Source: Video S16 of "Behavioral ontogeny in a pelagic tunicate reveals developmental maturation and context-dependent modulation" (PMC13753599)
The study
The authors film larvae, juveniles and adults of the planktonic tunicate Oikopleura dioica, track body parts with DeepLabCut, and sort posture and movement into recurring states with a hidden Markov model (HMM). Adults are filmed inside and outside the house, a secreted mucus structure that surrounds the animal and is used for filter feeding.

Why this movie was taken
It is an example of an in-house adult (day 5, wild-derived, sex not determined) for the segment assigned to HMM state S11. Single panel, monochrome camera, infrared (850 nm) illumination described as dark-field, although the frames show dark objects on a light background. No fluorescent marker; Synechococcus cyanobacteria were added to mark the house. Round agarose arena, 10 mm wide and 3 mm deep. Recorded at 30 frames/s; playback speed not stated, many frames are duplicates, no printed clock or scale bar.

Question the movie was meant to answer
What do the body, tail and position of an adult in its house do during this state?

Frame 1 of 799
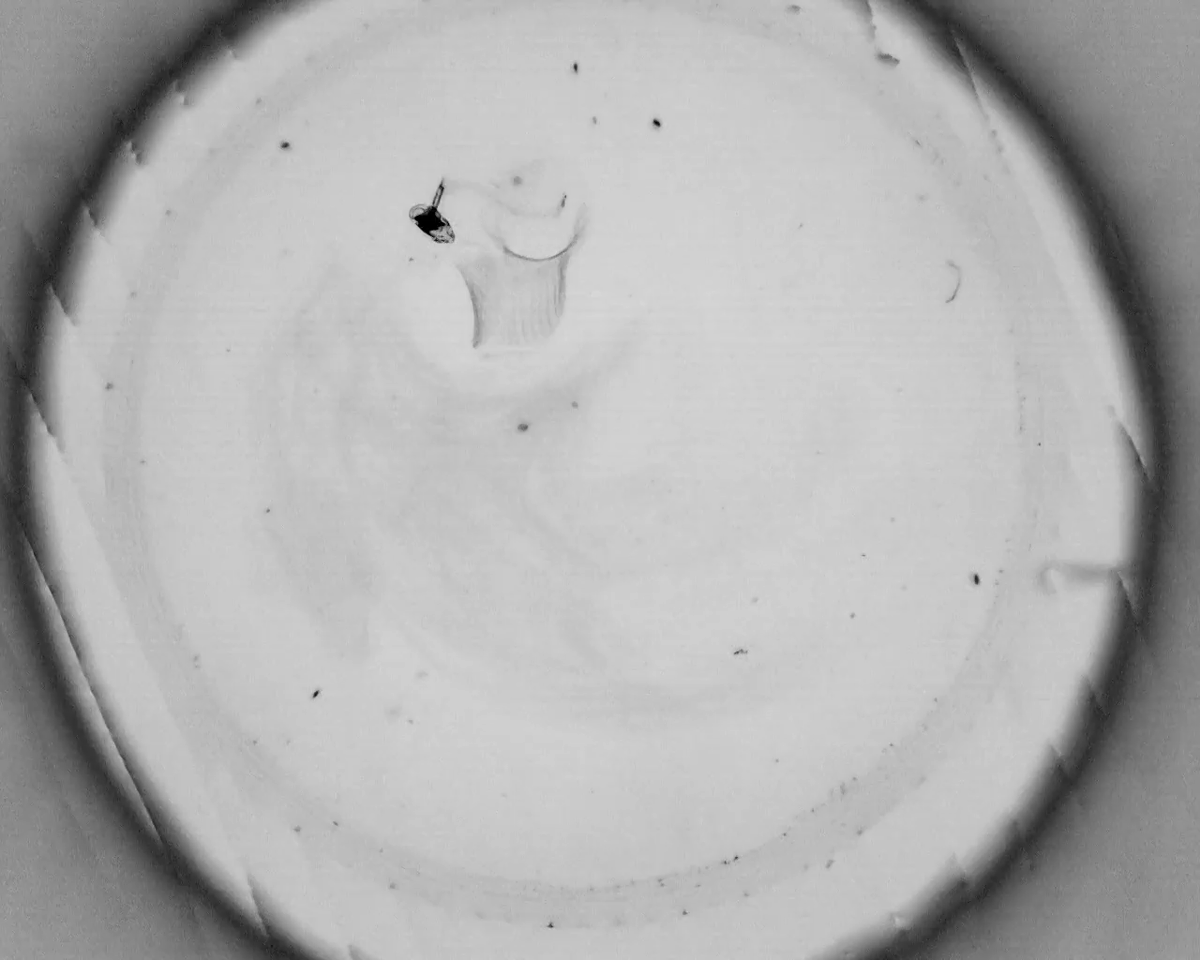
This is an adult *Oikopleura dioica* inside its house, a cellulose-containing mucous structure secreted by the trunk epithelium. From other work, tail muscle flanking the notochord bends the tail in waves, pumping water through the inlet filters and tail chamber into the food-concentrating filter. Particles held there are drawn to the mouth, trapped on the pharyngeal mucous net and passed to the gut, while outflow can propel the house. Trunk, tail and house therefore work as one pump, and the movie asks how posture, tail motion and position combine in state S11.

The animal is housed, with its filter inflated: the ribbed, curved walls stand open beside the trunk, probably made visible by retained Synechococcus. The clear margin around them suggests a transparent house excluding the surrounding cell-rich water. The compact trunk is densest over the organs, probably the gut; its tapered end, probably the mouth, points toward the filter. The tail leaves the trunk at a steep angle, sharp only near its base; a faint arc leading to a small dark streak may be the rest of the tail and its tip, blurred by beating. One frame cannot establish whether it is pumping, although the swirled haze nearby hints at recent flow.

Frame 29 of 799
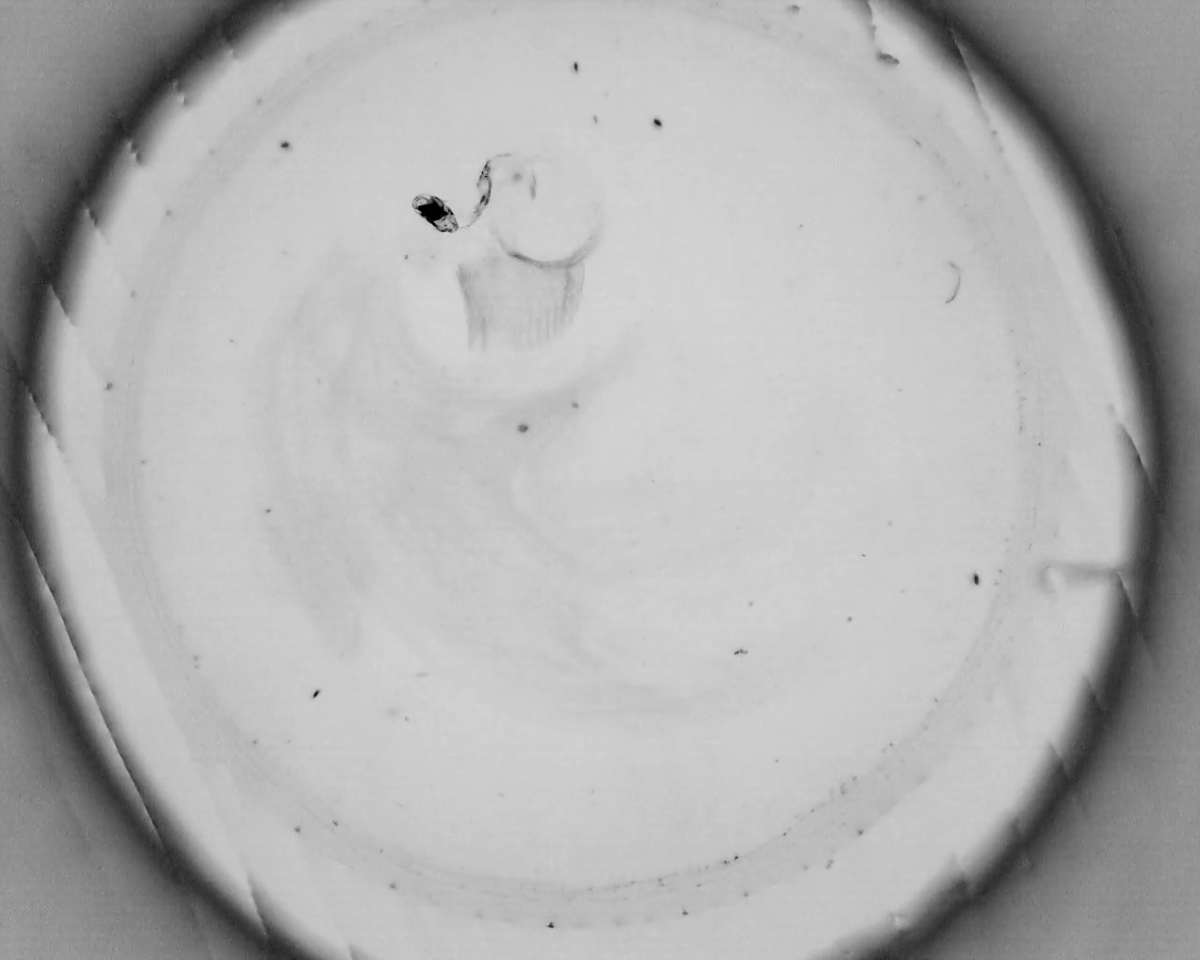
The animal is beating its tail inside the house, and the house is filling out around it. The tail base points steeply away from the trunk, then swings beneath or beside it, then returns, while the dark mid-tail bend shifts between positions and an S-shaped curve forms. This settles the earlier doubt about muscle activity and fits waves of alternating contraction on either side of the stiff notochord. The tail is a flat ribbon, so its dark stretches are probably sections turned edge-on; the faint arc I blamed on blur may be mostly tail seen face-on.

As the tail beats, the filter widens by about a sixth, its near wall spreads from a sharp line into two, and the rounded tail-chamber wall opens wider. The trunk moves back from the filter by about a fifth of its length, still facing it. In other work tail beating inflates the food-concentrating filters and stretches their elastic mesh (PMC10688231), so this is probably reinflation by pumping, though a slow roll of the house may add to it. No particle can be followed through the filter, so throughput itself is inferred.

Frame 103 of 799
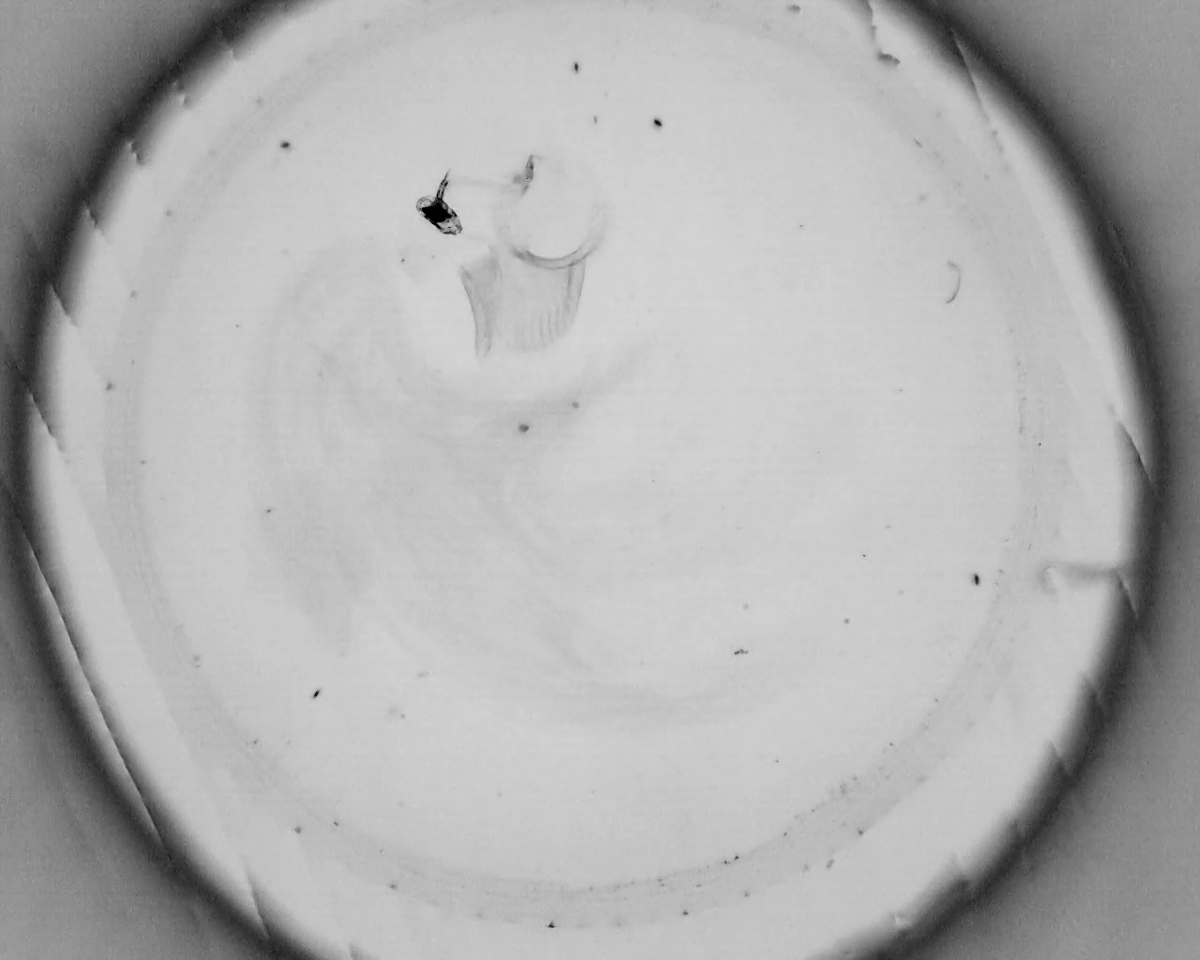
The animal keeps beating its tail without travelling, so its muscle work probably goes into moving water through the house, but the strokes weaken for a while and the house slackens with them. The tail first repeats its usual postures: a steeply raised base with an arch and trough, then a low base with a dark bend near the trunk. From about frame 61 to 75 the curves are flatter and the tail stretches almost straight across the chamber, although it never stops.

During those shallow strokes the filter narrows by about an eighth, its near wall draws into a single dark, concave band, and the trunk steps toward it by about a tenth of its length. Full strokes return and by about frame 99 the filter has regained its width and double near wall. The order, weak strokes then narrowing and strong strokes then widening, fits elastic walls held open by pumping better than rocking of the house. At frame 103 another flattened stroke comes with a fresh step of the trunk toward the filter. The trunk also rocks slightly with the beat, probably as recoil. The surrounding haze barely shifts, so actual throughput remains unproven.

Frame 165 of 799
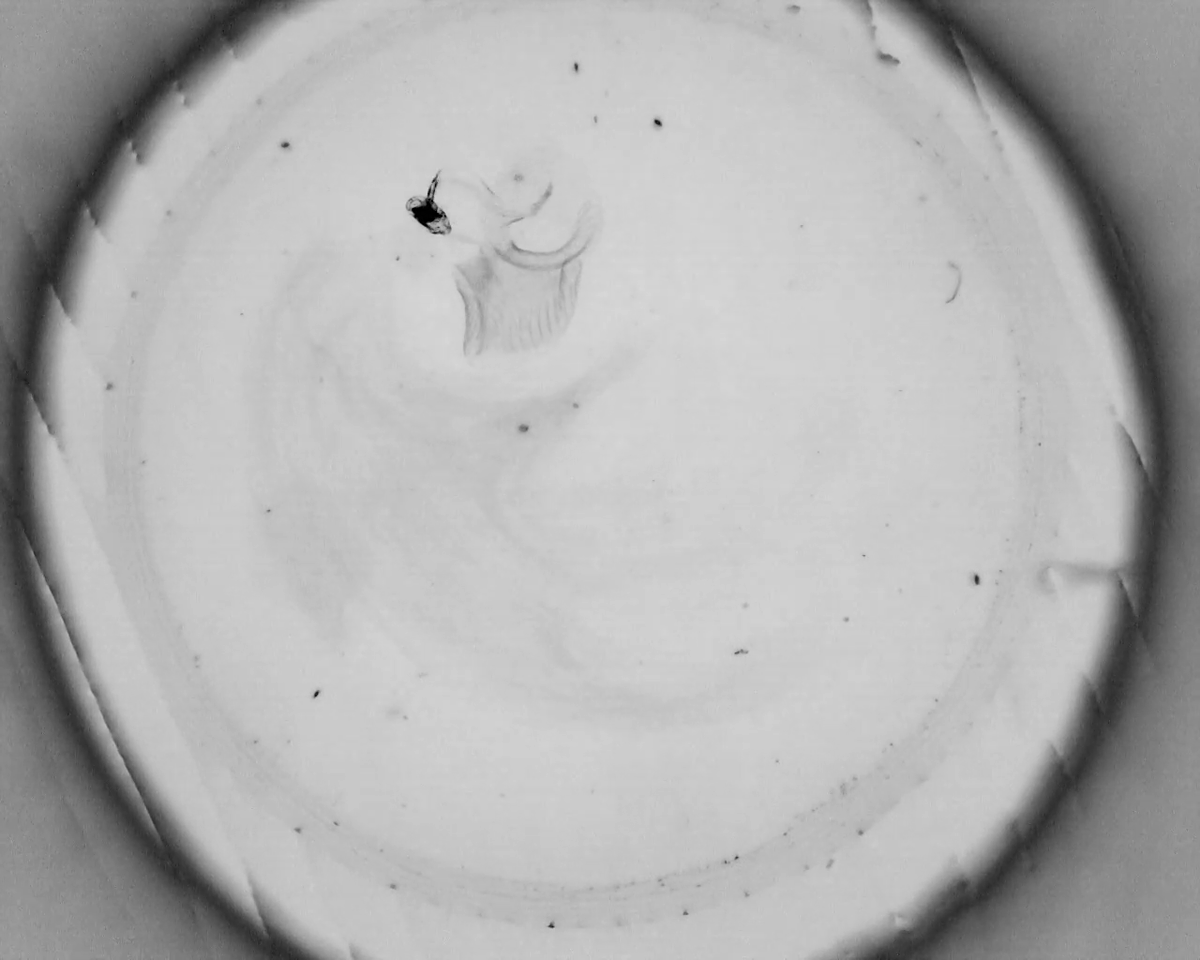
The animal's pumping lapses twice for a stroke or so and then runs evenly, and the house follows. Flattened strokes near frames 103 and 127 are each accompanied by a small, abrupt step of the trunk toward the filter and a narrowing of the filter by about 5%. Each time, normal strokes with an arch and trough return and the filter widens again over about 20 frames. These slips fit a house that loses some pressure when the stroke weakens and is pumped up again afterwards.

After the second lapse the beat is uninterrupted. The trunk then creeps away from the filter by about a fifth of its length and the rim of the tail chamber broadens from a thin arc into a double band, while the filter keeps its width. Sustained pumping has probably pushed the chamber to a fuller, slightly turned position, with off-axis outflow another possible cause of the turn. I earlier saw the trunk move back as recoil from a single stroke; the abrupt steps come with weakened strokes, and only the fine rocking follows the beat. The haze has shifted subtly, consistent with slow stirring but not proof of flow through the filter.

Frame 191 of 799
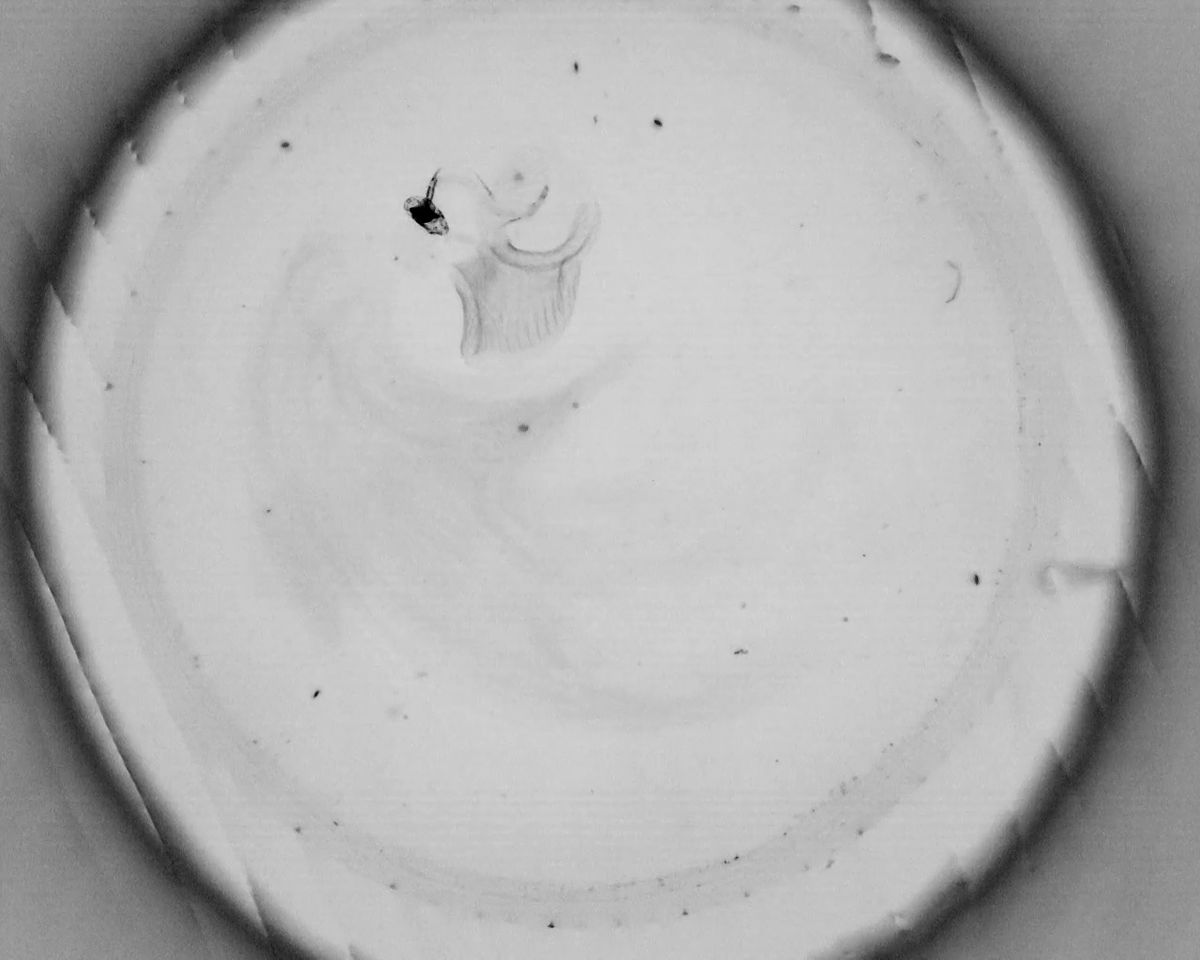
The tail muscles send bending waves along the tail without a lapse, and the housed animal keeps pumping in place. A dark bend appears beside the trunk with the base low, lies next near the middle of the tail, and then becomes the trough as the base rises again. Two bends are present at once in several moments, so the tail carries roughly a full wave, as expected when left and right muscle contract alternately with a delay along the notochord. The raised-base and low S-curve postures I described as alternatives are better read as phases of one wave.

Taken image by image, each bend moves outward from the trunk. The beat is fast compared with the imaging, so strobing could mislead here, but waves in housed *O. dioica* start at the tail-trunk junction and run to the tip (PMC10688231).

The filter holds its width and the trunk settles only a little farther back, so even strokes seem to keep the house steadily inflated. The far ribs sharpen a little, consistent with slight continued turning of the house. The haze barely moves, so flow through the filter remains inferred.

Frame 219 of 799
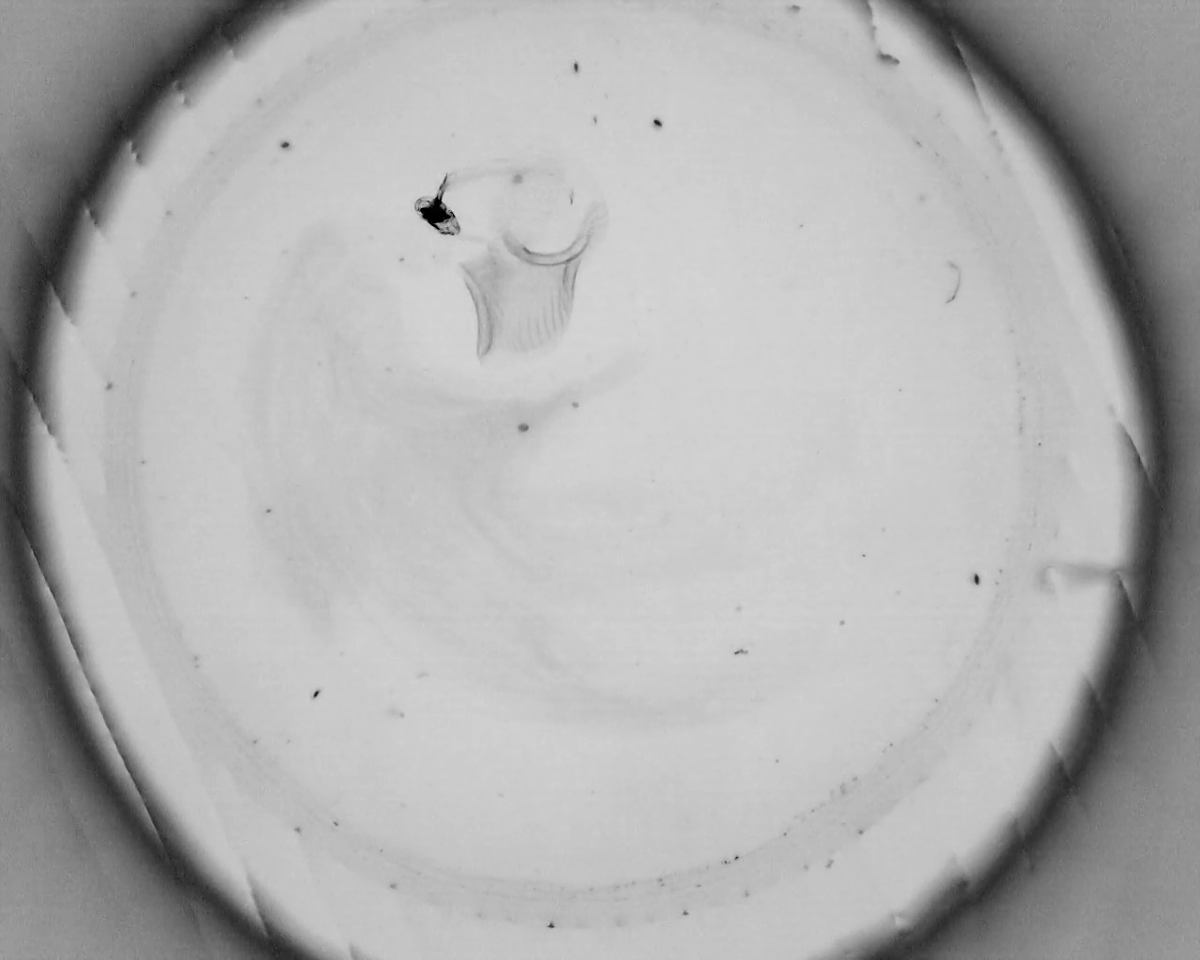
The tail muscles pause at the end of the interval, and the house relaxes as pumping pressure probably falls. Up to frame 215 the tail beats evenly: the base rises, drops low with a dark bend close to the trunk, and rises again with an arch and trough, while the filter holds its shape. At 217 the trough disappears and the tail lies in one broad, faint arch along the chamber, with only a short streak near its far side; at 219 it still lies in that posture, which a running beat would not produce.

In those same moments the trunk jumps toward the filter by about a quarter of its length, undoing its slow creep away. The filter narrows by several percent, its near wall becoming a sharper concave band, and the chamber rim tightens. Such an abrupt, coordinated change fits elastic recoil of a house held open by water pressure. In other work on this species, a tail arrest depressurises the house and briefly reverses the flow (PMC10688231); reversal cannot be seen here. The change is the opposite of the widening by frame 29, supporting the reading of that widening as reinflation.

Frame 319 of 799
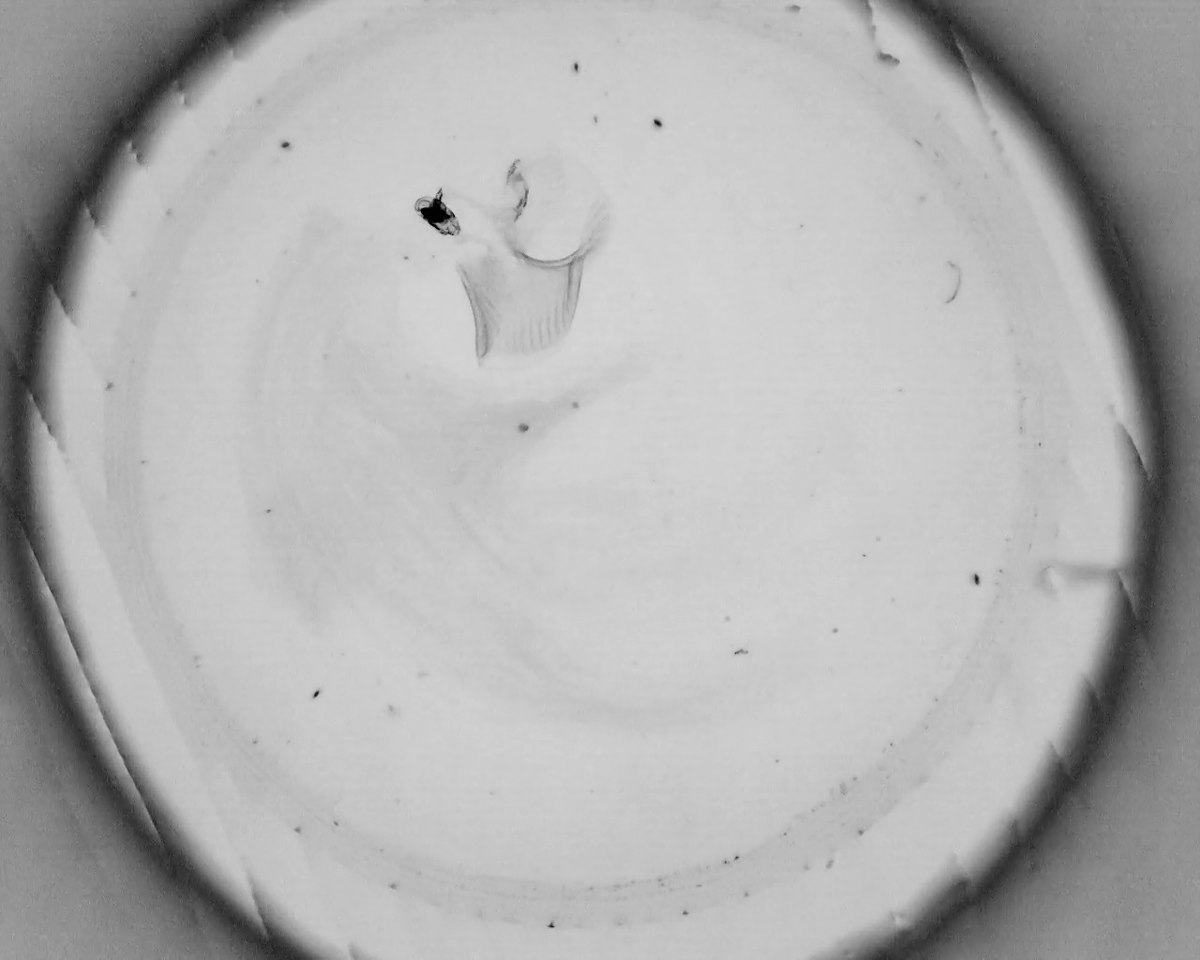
The animal restarts its pump and then works in short bouts, the house relaxing and refilling between them. The tail is still arched at frame 221; at 223 the base bends beside the trunk while the far streak stays put, and by 225 that bend has moved outward. A wave starting from rest at the base shows trunk-to-tip travel more directly than the running beat can. The filter, down by about a tenth, refills within roughly a dozen frames.

From there the beat is broken by flattened strokes near frames 245, 267, 289 and 311, about 22 frames apart. Each time the tail stretches almost straight or into a low arch, the trunk steps toward the filter by about a tenth of its length and the filter narrows by about 5%, then both recover as full strokes return. The pause at frame 219 was the longest of these interruptions so far.

In other work, relaxing and suddenly reinflating the filters stretches their mesh and frees trapped particles to move toward the mouth (PMC10688231). These small cycles may do the same, though no particle is seen to move. The animal keeps its place, facing the filter.

